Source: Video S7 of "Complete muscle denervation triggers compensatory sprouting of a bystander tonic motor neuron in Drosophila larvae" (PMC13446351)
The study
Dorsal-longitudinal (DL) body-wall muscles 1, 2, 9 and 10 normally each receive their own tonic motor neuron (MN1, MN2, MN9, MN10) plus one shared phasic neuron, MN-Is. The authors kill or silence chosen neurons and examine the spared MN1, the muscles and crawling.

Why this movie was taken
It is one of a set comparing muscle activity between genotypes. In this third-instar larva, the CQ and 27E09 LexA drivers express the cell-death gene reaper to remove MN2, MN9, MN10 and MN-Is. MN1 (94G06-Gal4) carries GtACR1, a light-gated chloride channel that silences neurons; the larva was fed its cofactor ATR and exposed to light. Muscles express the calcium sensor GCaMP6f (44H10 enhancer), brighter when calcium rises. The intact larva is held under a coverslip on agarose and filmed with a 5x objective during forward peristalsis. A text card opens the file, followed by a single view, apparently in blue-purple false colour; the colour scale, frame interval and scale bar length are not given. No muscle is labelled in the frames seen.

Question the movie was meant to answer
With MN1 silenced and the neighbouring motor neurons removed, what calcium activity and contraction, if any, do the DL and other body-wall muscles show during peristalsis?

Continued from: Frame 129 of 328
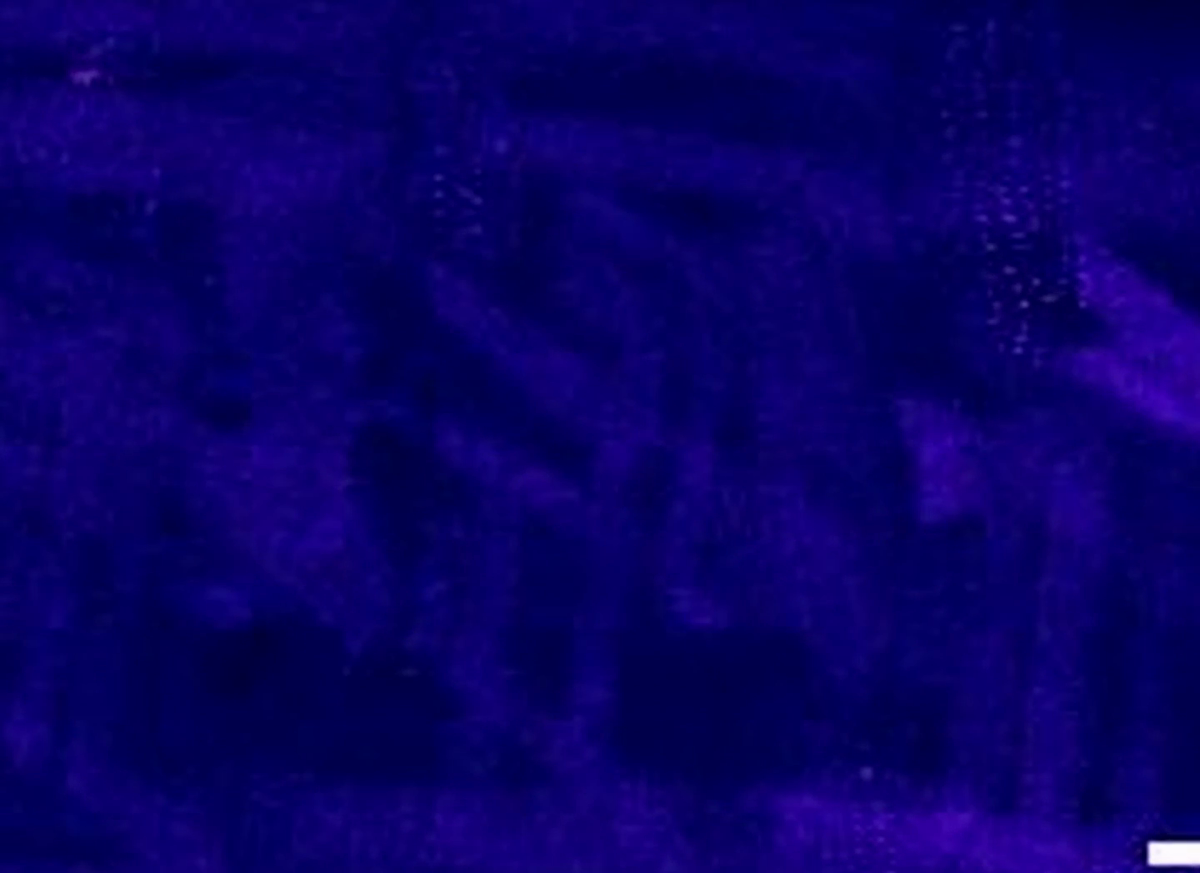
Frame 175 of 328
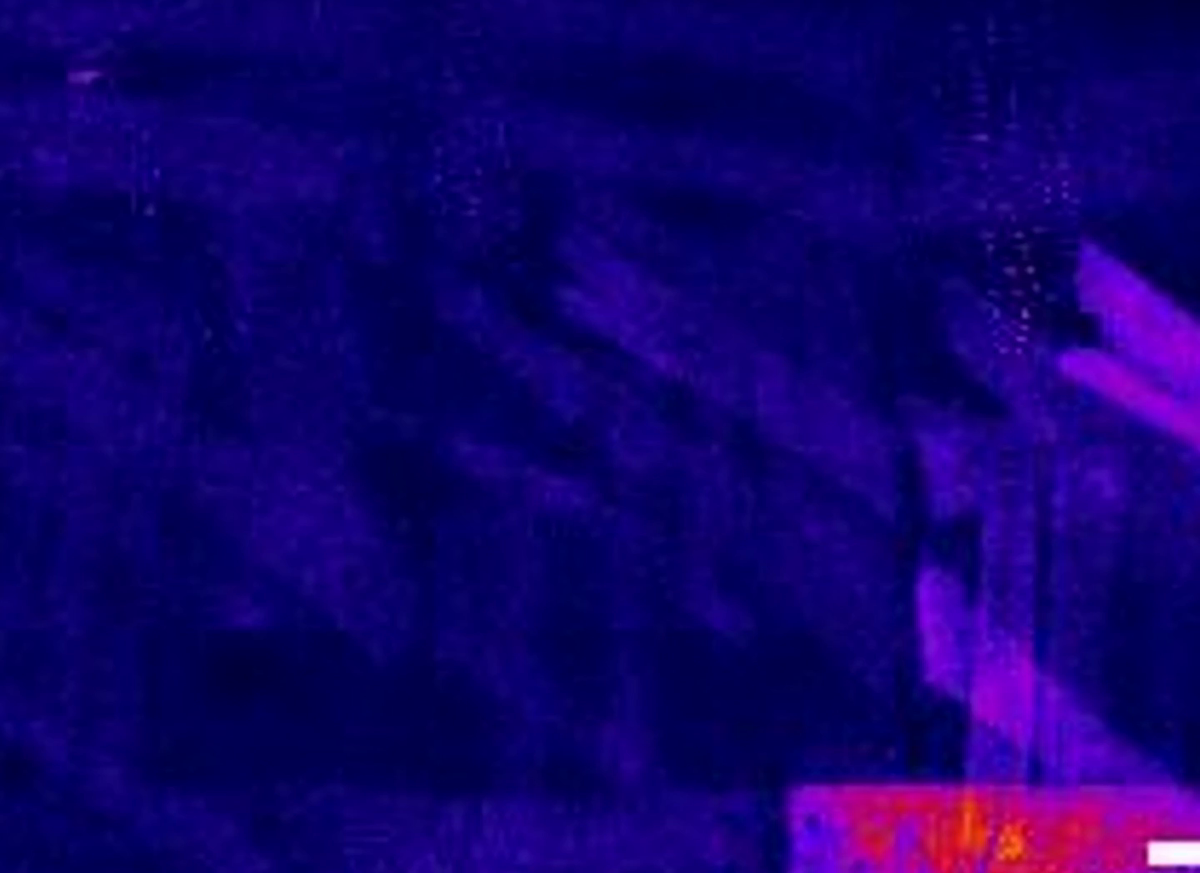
A peristaltic wave is now recruiting the body wall from one end of the field. The slanted edge fibres lead, their calcium climbing first and gradually. A longitudinal fibre at the margin opposite the DL group, probably a ventral longitudinal, starts soon after and then rises steeply to the strongest GCaMP6f signal so far, ending sharply where it probably inserts at a segment border. Only late in the interval do an oblique fibre and the upright lateral fibres beside it brighten. In other work on larval crawling, longitudinal muscles likewise lead transverse ones [PMC4980426]. This sustained, fibre-shaped rise settles the earlier doubt in favour of real recruitment over a focus shift.

Fibre ends have barely moved, so calcium is leading any clear shortening. The next segment has only just begun: a slanted pair of fibres there lifts faintly above rest at the end of the interval. The outlined DL area shows no comparable glow, but drive to its segment is only starting, so loss of drive is still only partly tested.

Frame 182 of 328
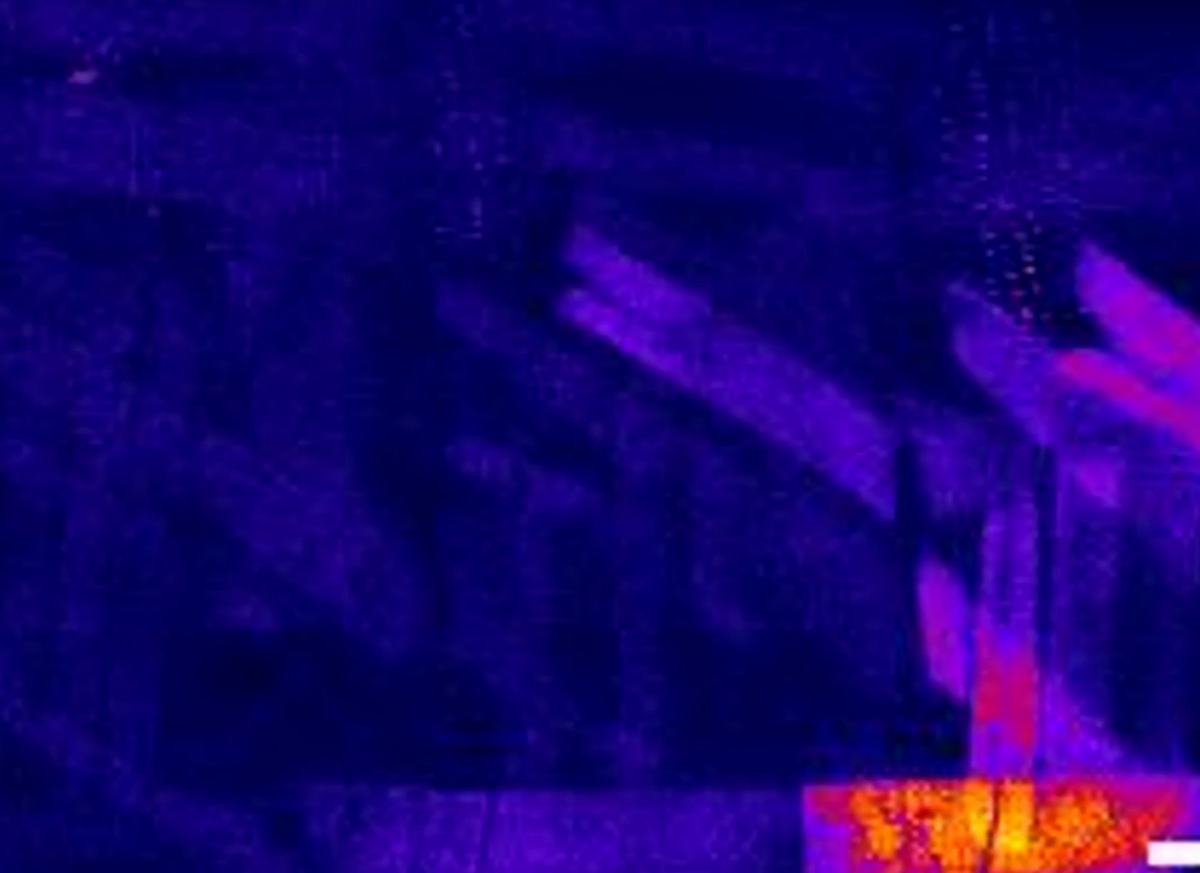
The wave has reached the next segment while the first is still building force. There, calcium rises along the full length of a slanted pair of fibres, probably dorsal or lateral obliques, and more weakly in the ventral longitudinal fibre, so spared motor neurons are probably being recruited one segment after another. In the first segment the longitudinal fibre climbs to a new peak and its end draws back slightly from the border, the first hint of shortening, although tissue drift could add to this. The upright lateral fibres brighten later and less; their hottest patch lies where an oblique fibre crosses them, so it is probably two signals summed.

This gives the first useful test of the DL group. The newly active slanted fibres lie next to the outlined area, yet no DL-shaped glow appears there. That favours lost drive in muscles 1, 2, 9 and 10, but the neighbours' calcium is still modest, so late or weak DL activity remains possible.

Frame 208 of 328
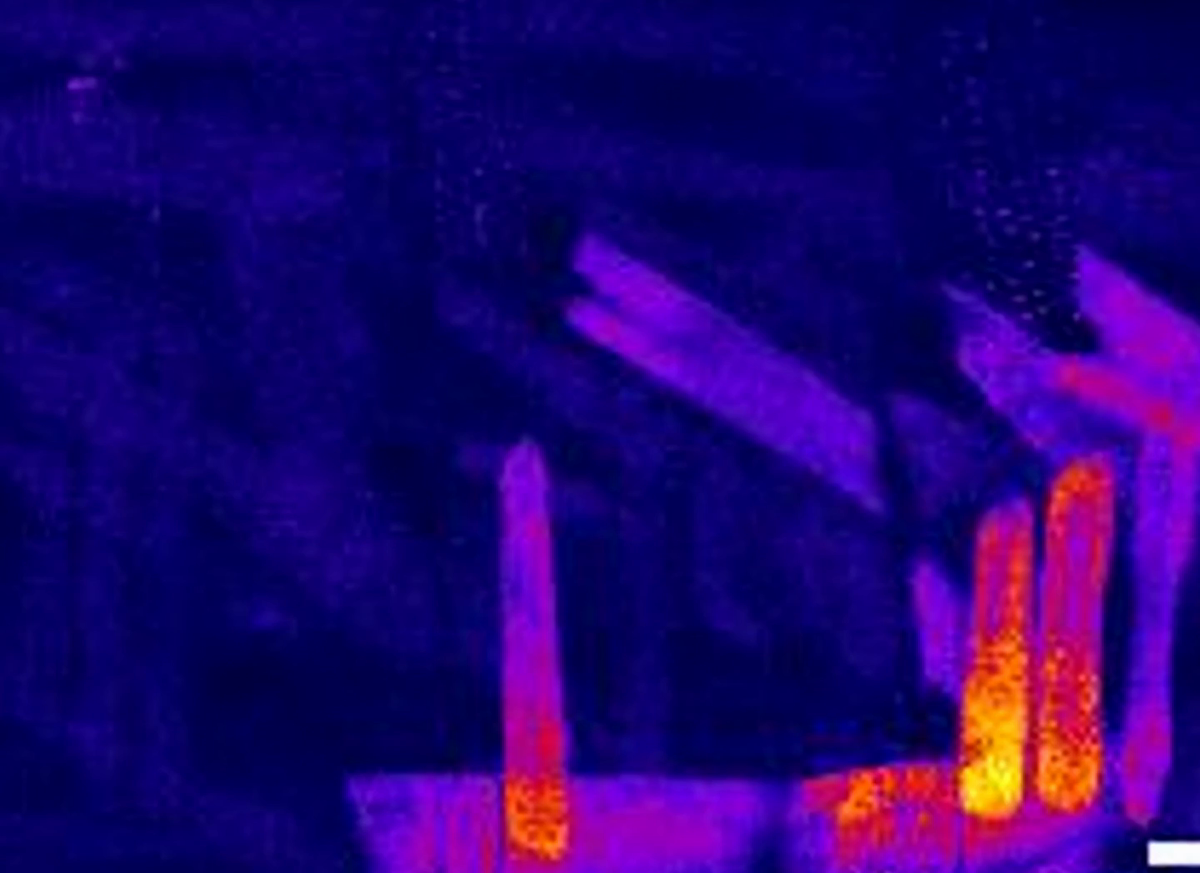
The motor circuit is now driving transverse fibres in both segments, after the longitudinal ones. In the first segment the upright lateral fibres, probably lateral transverse muscles, fill with calcium while the ventral longitudinal fibre falls from its peak, so the earlier remark that they respond less was only about timing. The next segment repeats the order: its oblique pair and ventral longitudinal fibre are already raised when a single upright fibre switches on late and steeply. In other work, an inhibitory premotor interneuron delays transverse motor neurons in this way. The hottest ends lie where upright and longitudinal fibres overlap, so signals probably add there.

The oblique pair's two ends draw slightly toward each other, which drift alone would not produce, so these fibres are probably shortening a little. With three muscle groups active in this segment, the adjacent DL area still shows no DL-shaped glow. This strengthens the case for lost drive in muscles 1, 2, 9 and 10, though it cannot separate ablation from MN1 silencing.

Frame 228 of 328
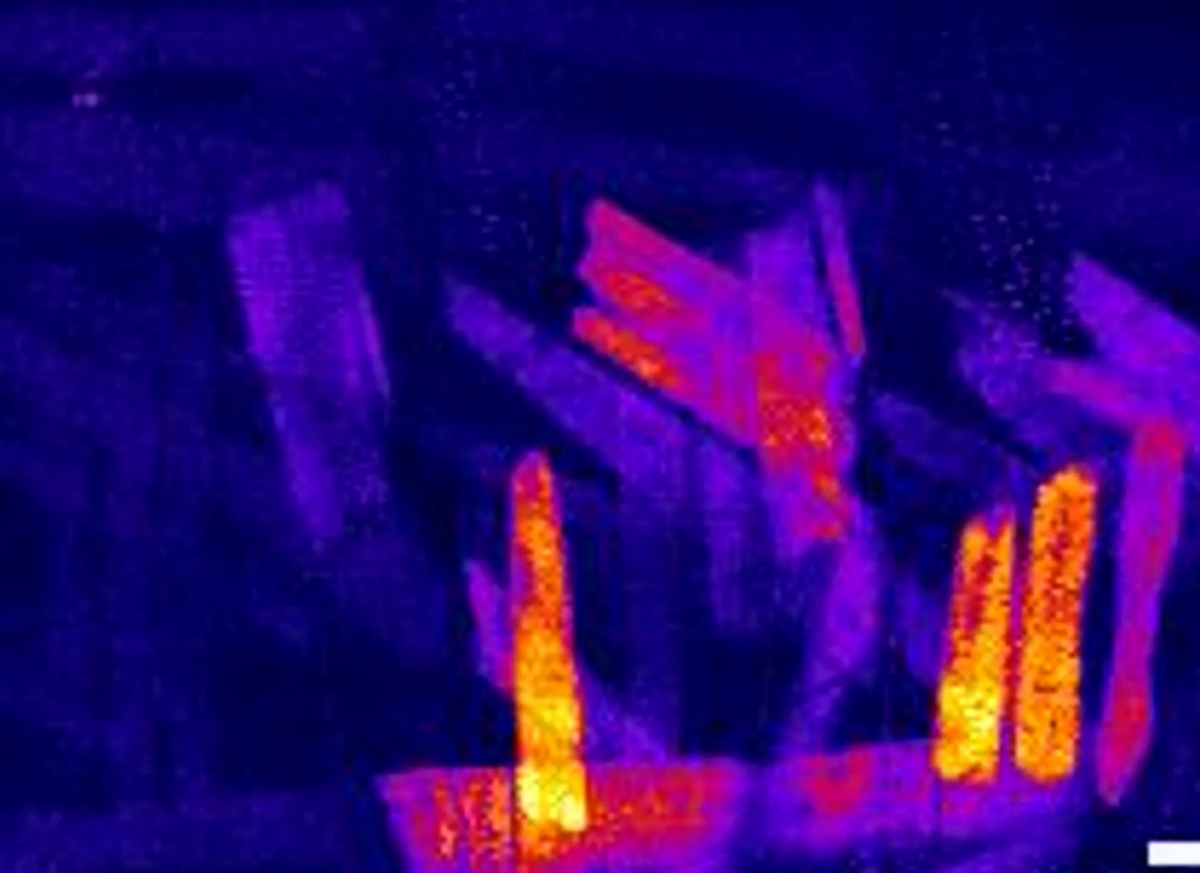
The wave is still building in the second segment and is starting to shorten it. Spared motor neurons keep driving its upright fibre and oblique pair, whose calcium climbs steadily. The ventral longitudinal fibre's two ends meanwhile draw together, which drift cannot explain: it has lost about a fifth of its length since this segment was first recruited, the clearest contraction so far. In the first segment that fibre dims while the upright fibres keep gaining calcium, so longitudinal muscles are relaxing before transverse ones.

A later group then switches on, mostly within one camera interval: steep fibres crossing the oblique pair, weaker slanted fibres below it, and a broad, dim patch one segment ahead. The patch's tilt and spacing suggest it repeats the steep group, perhaps a dorsal transverse or external oblique.

These steep fibres lie close to the DL area but stop short of most of it. They end ventral to the places outlined for muscles 1, 2 and 9, only just touch the rear lower corner of muscle 10's, and run far more steeply than any of the four. The rest of the outlined area stays at its resting level, so all four muscles look undriven so far.

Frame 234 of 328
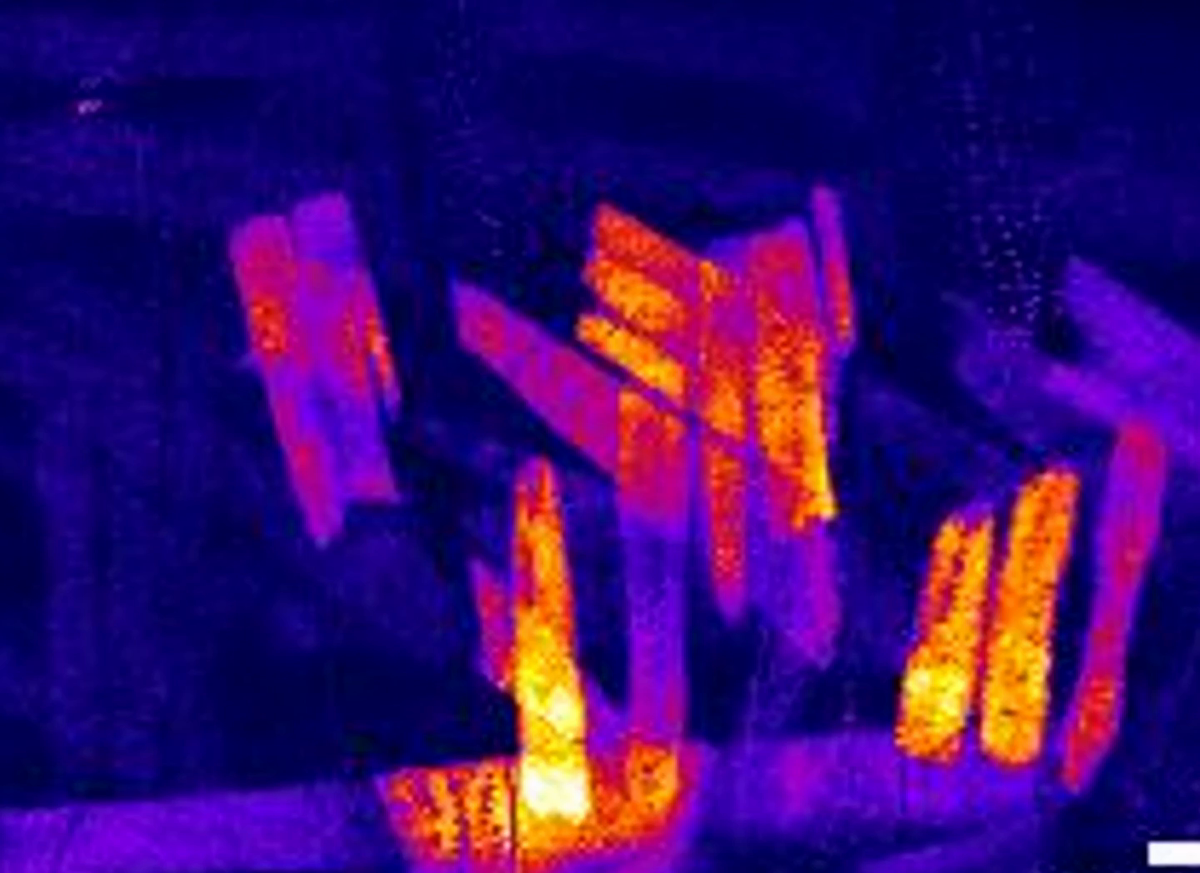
The wave is moving into a third segment while the second contracts more strongly. The second segment's ventral longitudinal fibre gains calcium and shortens further: its end at the shared border moves clearly inward, its far end hardly at all. The first segment's upright fibres follow, their ventral ends moving most, so they tilt as active muscle ahead probably drags them. They stay high in calcium while the longitudinal fibre beneath them fades.

The second segment's oblique and steep fibres brighten and sharpen into separate strips. In the third, the ventral longitudinal fibre begins to glow, and the dim patch there resolves into at least two side-by-side fibres. All this happens between one camera image and the next, so the order within the step cannot be read.

The tissue dorsal to these fibres remains dark, with no matching longitudinal glow. The front of muscle 10's outline and the outlines of 1, 2 and 9 lie clear of the bright obliques and do not rise, so lost drive now looks likely for all four; only the rear corner of muscle 10 is obscured.

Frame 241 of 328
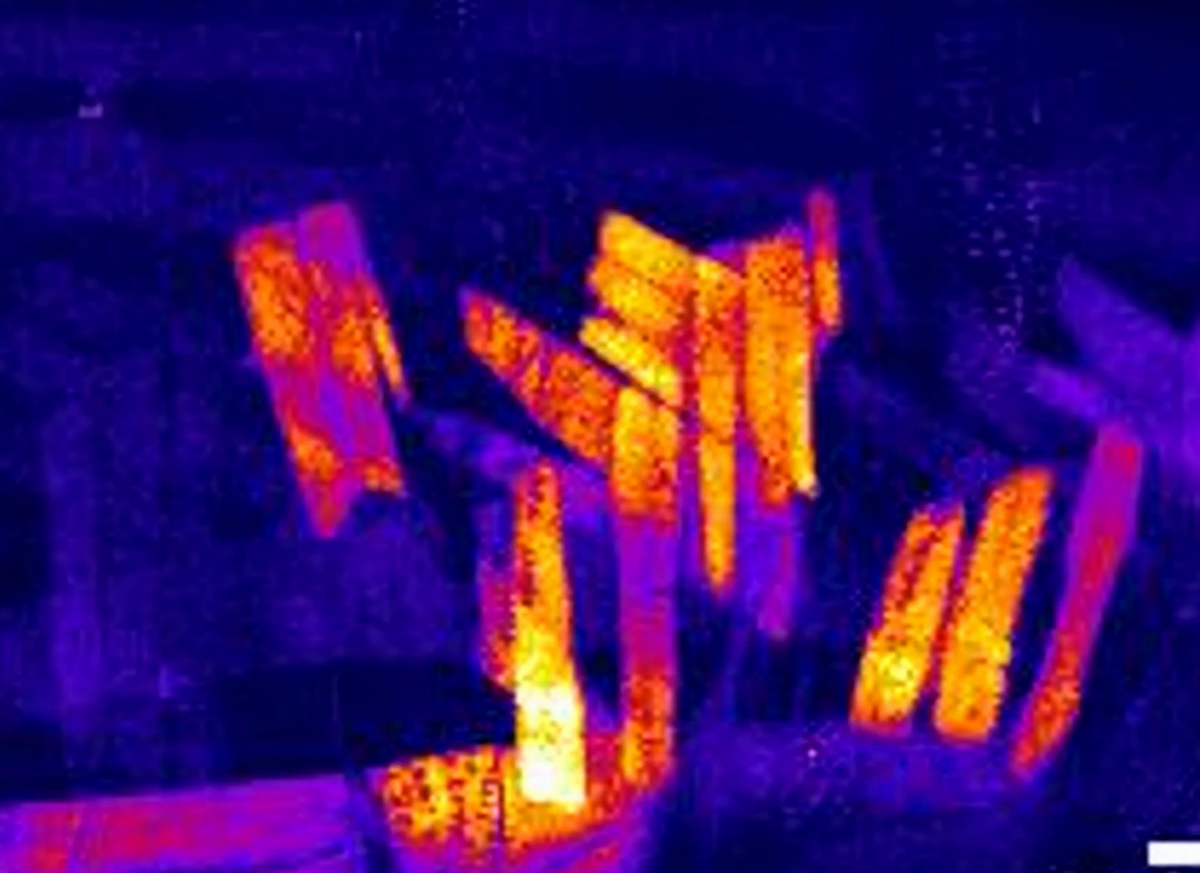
The second segment is now contracting through most of its visible muscle groups. Its slanted and steep fibres gain calcium together, and the steep fibres' ventral ends rise while their dorsal ends barely move, so they are shortening, not just drifting. The ventral longitudinal fibre reaches its calcium peak and is now about two-fifths shorter than when this segment was first recruited, drawn in mostly from the border shared with the first segment.

In the first segment, the upright fibres stay high in calcium and are visibly shorter, with their ventral ends pulled up and forward. Their movement is therefore active shortening plus drag, which adds to the earlier drag-only explanation. The longitudinal and slanted fibres there have faded, so relaxation also appears to start with the longitudinal group.

Ahead, the third segment's longitudinal and side-by-side fibres brighten, and a broad, faint longitudinal band begins to show between them, probably a lateral longitudinal muscle. A faint slanted fibre lies at the front of the second segment and probably belongs to it.

The dim DL tissue does not brighten despite this strong local drive, which strengthens the case for inactive muscles 1, 2 and 9, and for 10 except at its obscured rear corner.

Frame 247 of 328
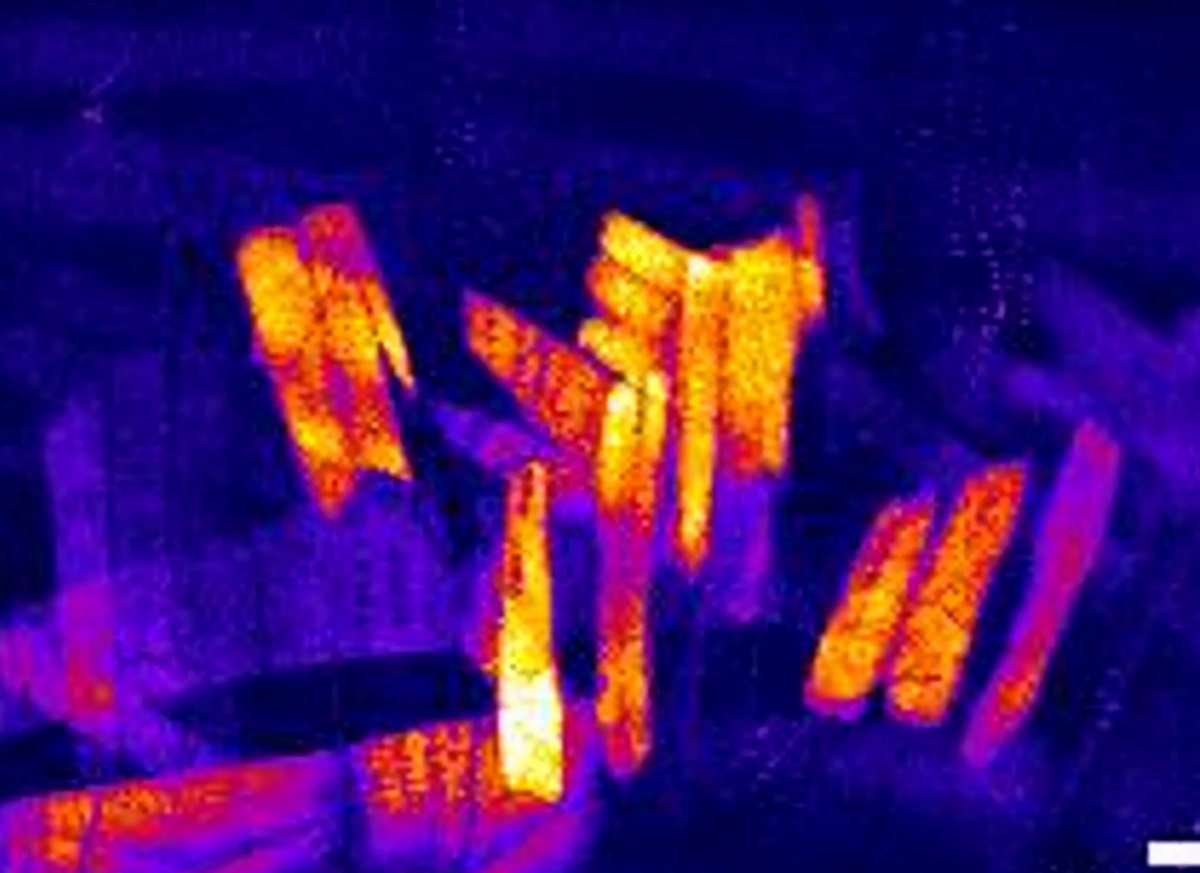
The peak of activity is shifting toward the third segment as the first begins to relax. There, the ventral longitudinal and side-by-side fibres gain calcium, a broad longitudinal band between them, probably a lateral longitudinal muscle, glows weakly along its length, and a dim upright fibre stands out near the forward edge. If that is the segment's transverse muscle, the longitudinal-then-transverse order is repeating a third time.

The second segment is still shortening. Its upright fibre nearer the first segment gains calcium in its dorsal half, and the rear steep fibres slide forward while the front of the group holds still, packing the fibres together. Its ventral longitudinal fibre draws in further from the rear border while its rear part dims, so relaxation may be starting there.

The first segment's upright fibres lose some calcium and swing forward, ventral ends most, with little further shortening. This phase is therefore mainly drag.

Beside the compacting fibres, the two borders of the second segment now also draw together dorsally, by roughly a tenth of a segment length, while the DL tissue between them does not brighten. The DL fibres are probably being shortened passively by their driven neighbours.

